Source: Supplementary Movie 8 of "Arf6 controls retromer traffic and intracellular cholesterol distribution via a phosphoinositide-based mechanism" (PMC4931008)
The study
The authors delete Arf6 in immortalised mouse embryonic fibroblasts (tamoxifen-inducible Cre) and test what this does to endosomal transport, phosphoinositide lipids and cholesterol. SNX6 is a sorting nexin that works with retromer, a complex that forms tubulo-vesicular carriers from endosomal membranes and returns cargo to the trans-Golgi network.

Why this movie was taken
It is the baseline recording of a live Arf6-knockout cell expressing GFP-SNX6, made before adding phenylarsine oxide (PAO, a PI4-kinase inhibitor, 1 µM). The same cell was filmed again later with the drug, in a separate movie. Single panel, spinning-disk confocal, 60x objective, 100 ms exposure, 37 °C, about 48 h after transfection. The display appears inverted, so dark marks are GFP-SNX6 signal on a pale background. The printed clock runs from 0.0 to 119.4 s. Many file frames are repeats (about 399 distinct, roughly 0.3 s apart). Scale bar 10 µm.

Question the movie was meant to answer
Before any drug, what shapes do GFP-SNX6 structures take and how do they move? Are there tubules, and if so how many, how long and how lasting?

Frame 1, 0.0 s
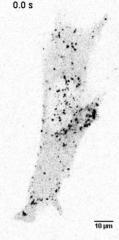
SNX6 is sitting on a large population of endosomes in this Arf6-knockout fibroblast, with a fainter pool that is probably cytosolic. SNX6 is a PX-BAR sorting nexin. In other work it pairs with SNX1 or SNX2, binds curved, phosphoinositide-bearing membrane and helps pull cargo into narrow tubules. Dynein, which SNX6 can contact through dynactin, helps draw these carriers toward the trans-Golgi network, where they detach and deliver cargo. PI4P has been linked to release of SNX6 from that motor complex, so blocking PI4-kinases with PAO in the later movie asks whether this lipid controls the life of the tubules. This recording supplies the undrugged starting point.

At time zero most SNX6 structures are compact puncta, spread from the cell's middle to its tips and crowded along a side protrusion and its edge. A few are short rods or chains about 1–3 µm long, which could be tubules or merely neighbouring endosomes that blur together. No long, thin SNX6 tubule stands out. The diffuse signal thins in the cell's middle, probably where the nucleus lies, although puncta still overlie it. One frame cannot show movement, or whether short tubules form and break quickly, and without a control cell the pattern cannot be attributed to Arf6 loss.

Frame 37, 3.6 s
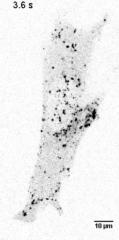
The SNX6 endosomes mostly hold their positions over these 3.6 s. Most of the larger ones in the cell body and around the probable nuclear region can be matched from start to end, shifting by well under a micrometre, as if tethered or confined by crowded cytoplasm. Sustained motor runs are not obvious among them. The smaller, fainter puncta turn over more: several in the thin upper arm dim or vanish, either by moving, leaving the focal plane or losing SNX6.

One short rod near the cell's middle resolves within about 2 s into two puncta roughly 1–1.5 µm apart. This could be fission of a small carrier, but two touching endosomes drifting apart would look the same. At the protrusion's edge, one bright spot breaks up into weaker ones, while the thick 5 µm bar beside it persists. The bar is too broad for a single tubule and is probably packed endosomes. No long, thin SNX6 tubule extends.

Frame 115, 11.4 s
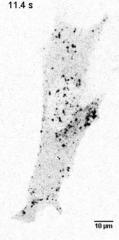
The SNX6 endosomes keep rearranging locally rather than travelling far. At the protrusion's edge, the thick bar gradually broadens inward and by 11.4 s looks like a lumpy group of separate puncta, which supports the earlier reading of packed endosomes rather than one tubule. At the protrusion's inner end, a loose row gathers into a compact patch, probably by clustering, though fusion cannot be excluded.

Beside the probable nuclear region, two neighbouring puncta draw into one slanted short rod by about 6 s, and a nearby round punctum becomes elongated by about 7.6 s. Both shapes last to the end, so they are not flicker. They could be short SNX6-coated buds or unresolved endosome pairs.

Turnover continues: a punctum at the base of the upper arm strengthens and stays, while others along the cell margins fade, through motion, focus or SNX6 release. Near the lower tip, puncta now line up into a nearly continuous streak of about 5 µm, the best tubule candidate so far, but its beaded look also fits aligned endosomes.

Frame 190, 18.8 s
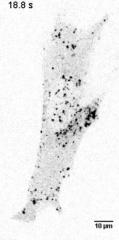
SNX6 structures beside the probable nuclear region now change shape in a way that fits short tubules. One blunt, lumpy rod straightens and lengthens from about 2 to 3 µm by 15 s, then stays slender to 18.8 s with its signal heavier at the ends. A neighbouring oval endosome thins after about 16 s into two dots joined by a faint bridge. SNX6 could be coating a neck drawn out between two membrane domains, perhaps by motor pull, but two endosomes separating would look similar, and no clean detachment is seen.

Other elongated structures come apart. The 5 µm streak near the lower tip resolves by about 15 s into a compact endosome and spaced puncta, favouring aligned endosomes, although a fragmenting tubule remains possible. Below the nuclear region, another elongated structure becomes two puncta.

In the upper arm, a small punctum smears out and shifts about 2 µm toward the tip between 16.6 and 18.8 s, so some SNX6 carriers also move away from the nucleus. The protrusion's packed endosomes stay put.

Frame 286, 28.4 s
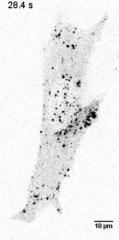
The clearest tubule candidates so far appear late in this interval. Two faint, slender SNX6 lines, about 2–4 µm long, lie in the cytoplasm above the probable nuclear region by 26.8–28.4 s. Both arise from puncta that were already there: one punctum holds its place and stretches from about 27 s, while the other elongates and dims from about 22 s. That fits membrane being drawn out into narrow SNX6-coated carriers better than whole carriers drifting into focus, although a punctum separating from a close neighbour could look alike.

The slender rod beside the nuclear region, by contrast, shortens, becomes lumpy and by 28.4 s is separate puncta. It could be a short tubule that divided, or endosomes moving apart. Its neighbour's bridged dots draw close again and do not detach cleanly, weakening the pulled-neck reading.

Near the lower tip, the compact endosome separates into two by about 22 s, and the member on the nuclear side moves about 2 µm inward by 28.4 s. Beside the protrusion's upper side, two adjoining structures gather into one curved patch, probably by clustering. The protrusion's packed endosomes largely hold position.

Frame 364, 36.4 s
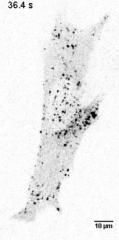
SNX6 tubule candidates prove short-lived here. Of the two slender lines above the probable nuclear region, one resolves by about 29.5 s into two puncta roughly 3 µm apart. Both puncta persist, as if a stretched carrier had divided, and from about 34 s the lower one is itself drawn out into a slanted rod. The other line lasts to about 32 s, when its signal shifts some 3 µm up to the paired endosomes. By 33–34 s one of these bears a tail about 4 µm long, which then breaks up, leaving a punctum just beyond the endosome at 34.6–36.4 s. A carrier docking on the endosome fits this, as does a tubule of the endosome that beads or divides.

Over the nuclear region, a round endosome elongates from about 33.6 s and by 36.4 s is a thin, slanted structure 2–3 µm long. Nearby, another slanted rod appears at 35 s. Motor pull on SNX6-coated membrane is a plausible cause, but neither is followed to detachment.

Near the lower-left tip, a bright endosome widens, then is replaced by weaker puncta between 33.6 and 35 s, through fragmentation, dispersal or focus. The curved patch beside the protrusion loosens, favouring clustering over fusion, while the protrusion's packed endosomes stay put.

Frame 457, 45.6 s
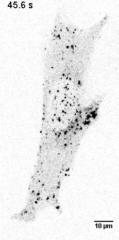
SNX6 again coats what looks like a narrow carrier, and this one lasts. Above the probable nuclear region, the rod that began to draw out from a punctum lengthens into a straight, slender line about 3–4 µm long by 39–40 s. It drifts about 1 µm toward the nuclear side and, though fainter, is still there at 45.6 s. No bright endosome sits at either end, so a free tubular carrier that is barely being transported is the likeliest reading.

Nearer the upper end, one of the paired endosomes again bears a continuous tail, about 3 µm long, from about 38 s. It lasts some 6 s, then shortens to leave a weak spot near its tip without visibly leaving, which favours an attached tubule but does not prove it.

Over the nuclear region, two puncta draw into a short rod at about 41–44 s, then become a compact cluster. The neighbouring slanted rod resolves into separate puncta, so it may have been two endosomes rather than a tubule.

The protrusion's packed endosomes no longer simply hold position: small structures beside the largest cluster gather into broader clumps, probably by crowding, though fusion cannot be excluded.

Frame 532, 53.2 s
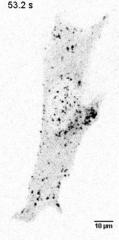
One SNX6 endosome in the lower cell body now makes what is probably a short motor run, against a mostly confined population. Two puncta sit about 3.5 µm apart until 50.3 s. The lower one then moves toward the nuclear side at about 3 µm/s, touches its neighbour by 51 s and slides past it, forming a brief rod, so that by 53.1 s it shows as a weaker spot on the far side. It is visible throughout, so this is transport, perhaps by dynein on a microtubule, and the rod is a passing contact rather than a tubule. Another punctum nearby shifts about 3 µm across the cell body between 45.6 and 50 s.

The slender line above the nuclear region finally fades at about 48 s, some 11 s after it formed. Close by, a small punctum moves up to a neighbour, is linked to it by a faint thread at about 46 s and has merged or docked by 52 s.

In the short lower-right process, a round endosome stretches along the process from about 47–49 s and remains elongated, about 2–3 µm long; it could be budding, or two endosomes lined up in a narrow space. A slanted SNX6 rod appears near the lower-left tip from 50.6 s as an adjacent punctum fades. No long tubule forms, and the protrusion's packed endosomes largely stay put.

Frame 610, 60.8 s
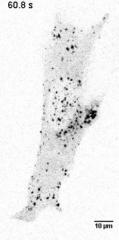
SNX6 endosomes in the lower cell body now give the best evidence so far of directed transport. The two puncta that parted at 53.2 s come back together by 54.4 s. From about 57 s a single punctum is left, and it moves roughly 4 µm toward the nuclear side by 60.8 s, creeping at first and then bursting to about 2 µm/s near 59–60 s. Slow creep broken by a burst suits a motor-driven endosome, although whether the pair fused or one lost SNX6 or left focus is unresolved. In HeLa cells SNX6 vesicles likewise fuse and divide with one another on their way inward (PMC2714578).

Several elongated shapes prove temporary. The stretched endosome in the lower-right process becomes compact by about 58 s, and the short rods along the lower right margin are round again, with no carrier seen detaching. The rod near the lower-left tip shrinks to a punctum that moves about 3 µm outward, toward the tip, by 57 s, then is lost. Above the nuclear region, an elongated pair compacts into one punctum by 59.6 s, through fusion or close overlap, and a nearby endosome gains a faint downward extension, possibly a bud.

No long tubule forms, and the protrusion's main cluster stays put.

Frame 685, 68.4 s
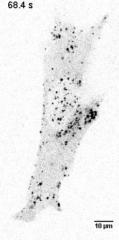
One SNX6 endosome near the lower-left tip moves in steps, as if motor pull alternates with tethering. It gains about 1 µm by 62–63 s, then pauses until about 67 s, and covers about 1.5 µm in the last 1.2 s. By 68.4 s it has advanced nearly 3 µm toward the nuclear side and is slanted with a small side extension, possibly membrane drawn out by the motor or a neighbour it touches.

Farther up the lower cell body, the punctum of the earlier run meets another. An isolated punctum backs about 2 µm toward the cell periphery as the runner advances, and by 61.7 s the two have become one spot, through fusion or close overlap. This spot then dims and blurs while drifting a further 3 µm toward the nuclear side by 68 s. Blurring as it dims fits movement out of the focal plane better than SNX6 release.

Below the protrusion's inner end, a round endosome gains a second lobe on its nuclear side by 64.6–66 s. A faint punctum lay there beforehand, which favours docking over budding. Along the lower right margin, a bright endosome and its weak neighbour become a more even rod, while a nearby pair drifts from about 2.5 to 3.5–4 µm apart. No long tubule forms, and the protrusion's main cluster stays put.

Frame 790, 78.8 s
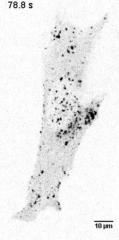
The endosome in the lower cell body, the one that had been moving in steps from near the lower-left tip, now makes the longest SNX6 run so far. It covers about 6–7 µm toward the nuclear side in 10.4 s, slowly at first, then about 2 µm between 73.6 and 75.4 s, then slowly again. Such bursts suit intermittent pull on microtubules, perhaps by dynein, against tethers or opposing motors. It elongates before the fast phase, appears as two spots at 75.4 s and is compact again by 77.2 s, so it may have stretched under load or passed a neighbour.

Toward the upper end, one of the paired endosomes carries a tapered SNX6 tail about 2–3 µm long from about 68.4 to 77.4 s. By 78.8 s the tail has largely drawn back into the body with no piece seen leaving, as expected of a bud or short tubule that fails to divide.

Along the lower right margin, the pair that had drifted apart closes to form a slanted rod by 75.4 s. A faint thin line about 2 µm long extends from it toward the nuclear side, but weak signal was already there, so new tubule growth is not shown.

Below the protrusion's inner end, the two-lobed endosome becomes one compact, stronger spot, favouring docking with tight overlap or fusion over budding. The protrusion's main cluster largely stays put.

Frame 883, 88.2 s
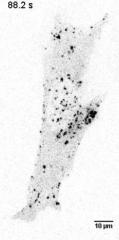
A SNX6 endosome now leaves its neighbour near the lower right margin and travels. It is still joined to the faint thin streak at 80.8 s. From about 81.4 s the bright punctum itself moves off, covering about 9 µm toward the nuclear side by 88.2 s, near 1.5–2 µm/s until about 85 s and slower afterwards, perhaps under dynein pull. The streak stays behind unchanged. Because a compact spot departs from a structure that formed when puncta closed together, undocking fits better than fission of a tubule, though fission is not excluded. The punctum dims near 87 s and recovers by 88.2 s, which suggests a change of focus rather than SNX6 release.

The endosome that made the long run advances another 3 µm, then stalls from about 85 s. A small punctum behind it falls farther back, either shed from it or newly in focus.

Near the lower-left tip, separate puncta become a slanted streak about 4–5 µm long by 80 s. It lasts to the end: a relatively durable tubule candidate, though still slightly beaded. In the lower-right process, two spots come together into one compact endosome by about 84 s. The protrusion's main cluster stays put.

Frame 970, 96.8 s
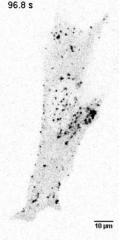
A SNX6 endosome near the lower-left tip makes another slow inward move. It advances about 3 µm between 88.2 and roughly 93 s, near 0.5 µm/s, then stops against the base of the slanted streak. By 96.8 s the streak has become a thick short rod plus a thinner hooked piece, so the earlier tubule candidate now looks more like a row of endosomes gaining a member, although a tubule on an endosome remains possible.

Below the protrusion's inner end, the compact endosome stretches to about 2 µm and looks two-lobed at 89.6–92.6 s, then rounds up again. That favours two docked endosomes over complete fusion, or a bud that retracts. Just beside it, two puncta become joined as a short rod from about 92.6 s.

Toward the upper end, an endosome lengthens into a rod of 2–3 µm, clear by 95.4 s, perhaps by budding or by taking in a faint neighbour. The endosome that made the long run stays stalled, as if tethered, and the small punctum behind it is lost. No long tubule forms.

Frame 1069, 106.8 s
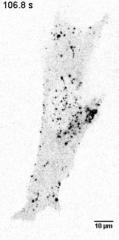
SNX6 now coats the most convincing tubules of the recording so far, both attached to endosomes. Toward the upper end, the rod noted earlier thins, and from about 103.6 s draws out into a gently curved tail. By 106.8 s it reaches roughly 5 µm from a brighter endosomal head, so budding now looks likelier than uptake of a neighbour. Above the probable nuclear region, a round endosome becomes tapered, shows a short tail by 105.2 s and at 106.8 s is joined by a thin line to a punctum about 5 µm away. That suits a tubule pulled along a microtubule, probably by a motor, although the line might bridge two endosomes. Neither detaches.

The stalled endosome in the lower cell body stays compact to 105.2 s, then becomes two weaker puncta about 2 µm apart, consistent with stretching or fission after its tether gives way. Near the lower-left tip, the thick rod loosens into puncta, favouring grouped endosomes. In the protrusion's main cluster, a pale gap that was already present deepens into a clear loop by about 102 s, probably by rearrangement of packed membranes.

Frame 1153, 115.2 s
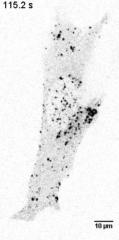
The SNX6 tubule near the upper end now breaks off, the clearest detachment in the recording. Its tail thins next to the endosomal head, and at about 108.2–108.4 s a gap opens and a slender piece about 2 µm long comes free. The piece can be followed without a break to 111.6 s, travelling about 5 µm toward the nuclear side at roughly 1.5 µm/s and turning as it goes, before it fades by 112 s. The head stays behind and becomes compact. Fission followed by motor-driven transport fits well, with SNX6 release or loss of focus ending the signal.

Above the probable nuclear region, the thin line between the other endosome and its punctum changes owner. The endosome's tail shortens, lengthens again by 111–112 s and is gone by about 113 s, while the punctum at the far end now bears a slender tail of 2–3 µm pointing back, still there at 115.2 s. A bridging tubule that parts near its endosome would do this, though two separate tails remain possible.

In the lower cell body, the two weaker puncta reunite as a brighter, closer pair at 111.0 s, which weakens the earlier fission reading. The protrusion's loop closes up into separate puncta by about 114 s, supporting packed endosomes, but beside it a small ring about 2 µm across appears from about 109 s and holds to 115.2 s. It could be an enlarged endosome with SNX6 on its rim, or more packed puncta.

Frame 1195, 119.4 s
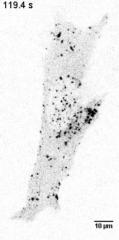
The recording ends with SNX6 endosomes still motile and changing shape. The pair in the lower cell body moves again: its leading punctum advances about 1.5 µm toward the nuclear side. The two look joined as a rod near 118.0 s, then sit about 2 µm apart, which fits either a stretched endosome or two endosomes moving loosely together. Below the protrusion's inner end, the lengthened endosome is two-lobed at 116.6 s and rounds up by 118.8–119.4 s, without visible release. Above the nuclear region, the slender tail on the far punctum thins and shortens by about 118–119 s, and other puncta there become joined by a faint curved line, possibly a short tubule.

In the protrusion, the small ring is still closed at 116.4 s, then opens on one side and is lost as a ring by about 117–118 s. An enlarged endosome that flattens, or packed puncta that shift apart, could each explain this.

Before drug, then, SNX6 marks mainly compact, confined endosomes; convincing tubules are few, about 2–5 µm long, last from seconds to about 11 s and rarely detach visibly. Without control cells, this sparseness cannot be assigned to Arf6 loss.

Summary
SNX6 binds curved, phosphoinositide-bearing endosomal membrane; in other work it helps retromer draw cargo into tubules and links these endosomes to dynein through dynactin (PMC2714578). In this undrugged Arf6-knockout fibroblast, SNX6 sits mainly on compact endosomes that jostle locally, as if tethered or crowded; over any 3.6 s, about nine in ten of the puncta that can be followed shift by less than 1 µm. The large group in the side protrusion persists from 0 to 119.4 s while rearranging internally. A minority travel. In the lower cell body, one punctum moves about 4 µm toward the nuclear side at 57–60.8 s and then meets another. A second endosome, which can be followed from a split near the lower tip at about 22 s, advances some 20 µm inward by 106 s in creeps, bursts and stalls, with its longest run at 68.4–78.8 s. A few puncta move outward. Slender SNX6 lines form from puncta at about 27–32 s and 36–48 s. An endosome leaves a thin streak near the lower right margin at about 81.4 s, probably by undocking. The most convincing tubules extend from endosomes at 103.6–106.8 s. One breaks off at about 108.3 s and its free piece runs about 5 µm at 1.5 µm/s; the other appears to part near its endosome at about 112.4 s, leaving a tail on the punctum at its far end. Many other rods resolve into neighbouring endosomes.

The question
The movie answers this partly. SNX6 structures are mostly round puncta, with short rods and clusters, and most move little; a few make runs at roughly 0.5–3 µm/s. Tubules do occur, but only a handful are convincing. They reach about 2–5 µm and last from a few seconds to about 11 s. The lines at 28.4 and 40 s, the tail at 68.4–77.4 s that draws back, and the endosomal tails at 103.6–109.6 s show them best; 0.0, 60.8 and 119.4 s show how dominant puncta are. Exact counts and lifetimes stay uncertain because aligned endosomes mimic tubules, and crowding or focus changes can hide them. One cell without a control cannot show what Arf6 loss does, and the drug effect needs the later movie.

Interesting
1. SNX6 endosomes remain concentrated in the side protrusion next to the nuclear region, where a pale gap present from about 78 s sharpens into a loop by 102 s and a separate small ring appears at about 109–117 s. These could be enlarged endosomes or packed puncta, and the whole group may be the pool near the trans-Golgi network. Confidence is high for the cluster, low for the ring's nature. Z-stacks, endosome and trans-Golgi markers and correlative electron microscopy would test it.

2. In the lower cell body, endosomes move toward the nuclear side in bursts and stalls and sometimes meet (50–88 s), possibly reflecting dynein working against tethers or opposing motors. In HeLa cells inward SNX6 movement is toward microtubule minus ends, with fission and fusion on the way (PMC2714578). Confidence is high for the motion, low for the mechanism here. Imaging microtubules and ER with SNX6, then inhibiting dynein, would test it.

3. Below the protrusion's inner end, an endosome repeatedly becomes two-lobed and compact again (64–79, 89–97 and 113–119 s). It could be docked endosomes or a bud that fails to separate. Confidence is moderate for the shape changes, low for the cause. Super-resolution imaging with a luminal cargo, photoactivated in one lobe, would test whether the lobes are continuous.

